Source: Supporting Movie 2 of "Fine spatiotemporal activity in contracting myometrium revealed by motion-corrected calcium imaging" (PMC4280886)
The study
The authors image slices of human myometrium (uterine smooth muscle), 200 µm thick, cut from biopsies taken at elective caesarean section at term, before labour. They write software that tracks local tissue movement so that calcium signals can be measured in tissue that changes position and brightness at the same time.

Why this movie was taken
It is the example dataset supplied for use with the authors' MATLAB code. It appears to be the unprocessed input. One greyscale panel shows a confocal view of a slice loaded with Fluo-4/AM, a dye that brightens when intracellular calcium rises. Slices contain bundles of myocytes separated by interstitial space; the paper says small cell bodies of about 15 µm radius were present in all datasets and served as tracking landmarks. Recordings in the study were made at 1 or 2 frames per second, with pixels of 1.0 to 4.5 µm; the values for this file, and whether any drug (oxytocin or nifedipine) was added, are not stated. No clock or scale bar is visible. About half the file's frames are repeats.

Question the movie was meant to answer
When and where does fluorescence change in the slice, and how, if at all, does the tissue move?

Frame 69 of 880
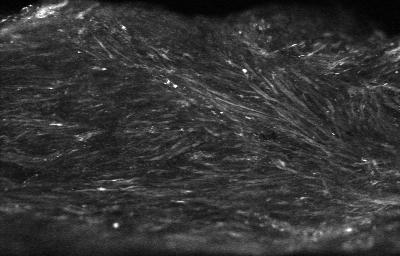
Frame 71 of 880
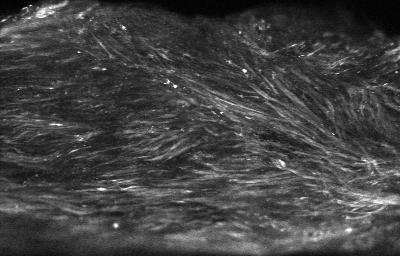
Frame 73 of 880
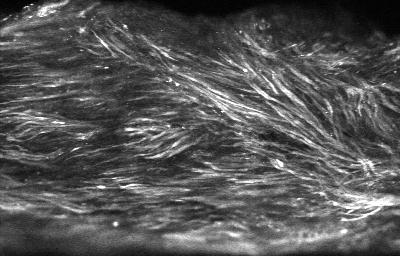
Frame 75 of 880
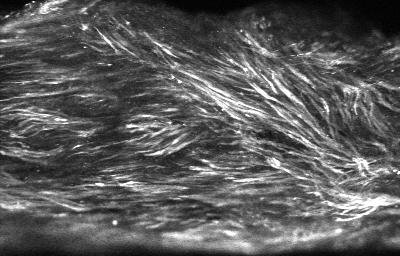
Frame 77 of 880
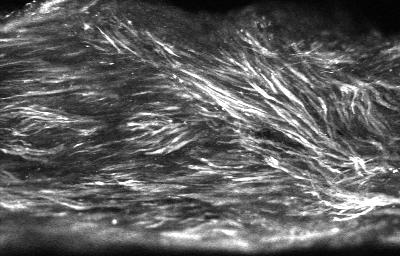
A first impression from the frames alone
A slow, shared calcium ramp precedes the contraction and returns at the end of the long rest. Myocytes in differently oriented bundles brighten together by about 2-4% before the steep onset. A ramp of similar size and pace returns at the end (frame 879 against 853) without landmark movement. A ramp shared across the slice suggests coupled membranes drifting toward threshold together rather than one focal trigger. If it is reproducible, it would be an optical warning of the next contraction. The link to membrane potential is inference, and the movie ends before a second onset.

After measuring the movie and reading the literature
Faint calcium creep before womb-muscle contraction
In one slice of human womb muscle, calcium-dye brightness crept up by about 2 per cent across most of the muscle for roughly the last 5 seconds before the one contraction onset filmed, and crept up again in much the same places as the film ended, which a figure in the paper suggests is just before the next contraction.

The cause of this ramp is untested: there is no voltage record, no drug and only one slice. What can be checked is whether it is there.

It is, twice. Human uterine muscle rests for minutes between contractions. Here brightness creeps up about 2% before the onset at frame 71, and about 1.4-1.7% in the last frames of the film. The largest comparable rise in the scanned rest was 0.6%, with no contraction after it. Both ramps accelerate, but the second is about four times faster by fit, so 'similar pace' is only loosely right.

It is mostly in muscle. Of 53 muscle tiles, 85% and 83% rose by more than 1%, in a similar pattern both times (r = 0.80). Two bright regions that brighten little in the contraction stayed flat, and the tissue moved less than 0.2 pixel. Some evidence is less tidy. Three of 12 upper low-amplitude tiles also rose in the first event. The ramp follows contraction strength only weakly. Compact bodies brightened in raw signal, and after local background subtraction were too noisy to serve as a control. The other movie is the same recording, so there is no independent repeat.

The film stops before a second onset. The paper helps: its Fig. 9 times fit this film at two frames per second, and its long trace starts the next contraction near 440 s, where the film ends. That match is inferred. Figure 8E plots the same slice with upturns before four of five contractions; the fifth, under oxytocin, has none. Those upturns span about 100 s, so the figure cannot isolate the last-seconds ramp. The text never mentions either.

The best explanation is slow depolarisation towards threshold, recorded electrically in mouse uterus, with a graded calcium rise. Light from deeper active tissue is a serious rival, because the curled lower edge ramps most.

The reader argued for shared drift 'rather than one focal trigger'. That cannot be decided. The steep upstroke appears earlier low in the field, but laser scanning reads a frame line by line, and the mean signal climbs about 0.4 of its rise in one frame, so scan delay may account for much of it. The early upper-left corner does not fit scan delay. A shared ramp and a focal trigger can also coexist.

So: a real, small prelude in one slice, probably the calcium side of a known electrical event, plotted as an average in the source but undescribed. The spatial spread is what remains new. The deciding tests are voltage recorded with calcium over several cycles, nifedipine, and gap-junction block.

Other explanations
1. Out-of-focus light from tissue already active below or outside the field (lower edge is curled, out of focus, and ramps most). For: gradient toward the bottom, compact bodies brighten in raw signal. Against: upper bundles rise about 1.5% beside flat bright tissue. Not excluded: 0.25.
2. A minority of early-firing cells averaged into each tile. For: known inter-contraction oscillating cells (Fig. 6; PMC4503816). Against: 83-85% of tiles exceed 1%. Single cells are too noisy here: 0.15.
3. Laser or detector drift. Against: 2 of 2 bright control regions flat, twice. 0.03.
4. Focus or position drift. Against: shifts at most 0.16 px, sharpness steady. Likely explains the slow rise in lower-edge tissue from frame 600, not the late acceleration. 0.05.
5. Video compression leaking the bright onset backwards. Against: rise begins about 10 frames before; two encodings; no later bright frame in the file for event 2. Could touch frame 69 only. 0.02.
6. Calcium handling without a voltage change (store or pump): indistinguishable here, 0.15.

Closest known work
Nearest opened: PMC4197863 (passages): microelectrodes in mouse myometrial strips show 'slow, inter-contraction, depolarization of resting membrane potential followed by transient complex action potentials'. Same phase of the cycle; voltage in mouse, not calcium across a human slice.
PMC4280886 (source, opened): same slice; Fig. 8E plots the averaged upturn, without comment. Left as new: that the last-seconds ramp is spread over most muscle tiles with a similar map twice.
PMC4503816 (same group, text opened; figures not viewed): most cells called quiescent between global transients; baselines drawn through the lowest points.
PMC13134432 (review, opened in part): no fixed pacemaker, many initiation sites; no optical ramp in the parts read.
Bru-Mercier et al. 2012: searched, not found, not read.

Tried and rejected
Withdrawn on re-check: my statement that an ordered upstroke refutes 'no focal trigger', and that the ramp predicts direction; line-by-line scanning can produce much of that order, and the upper left breaks it. Withdrawn: compact bodies as a clean negative control. Rejected: dark corners as drift control (too dim); the 'low-amplitude tissue' mask (contaminated by the moving lower edge); frame matching of the two movies by noise (r about 0.015). First rest scan failed through a window-parity bug, redone. Motion during the full contraction not measured (script error).

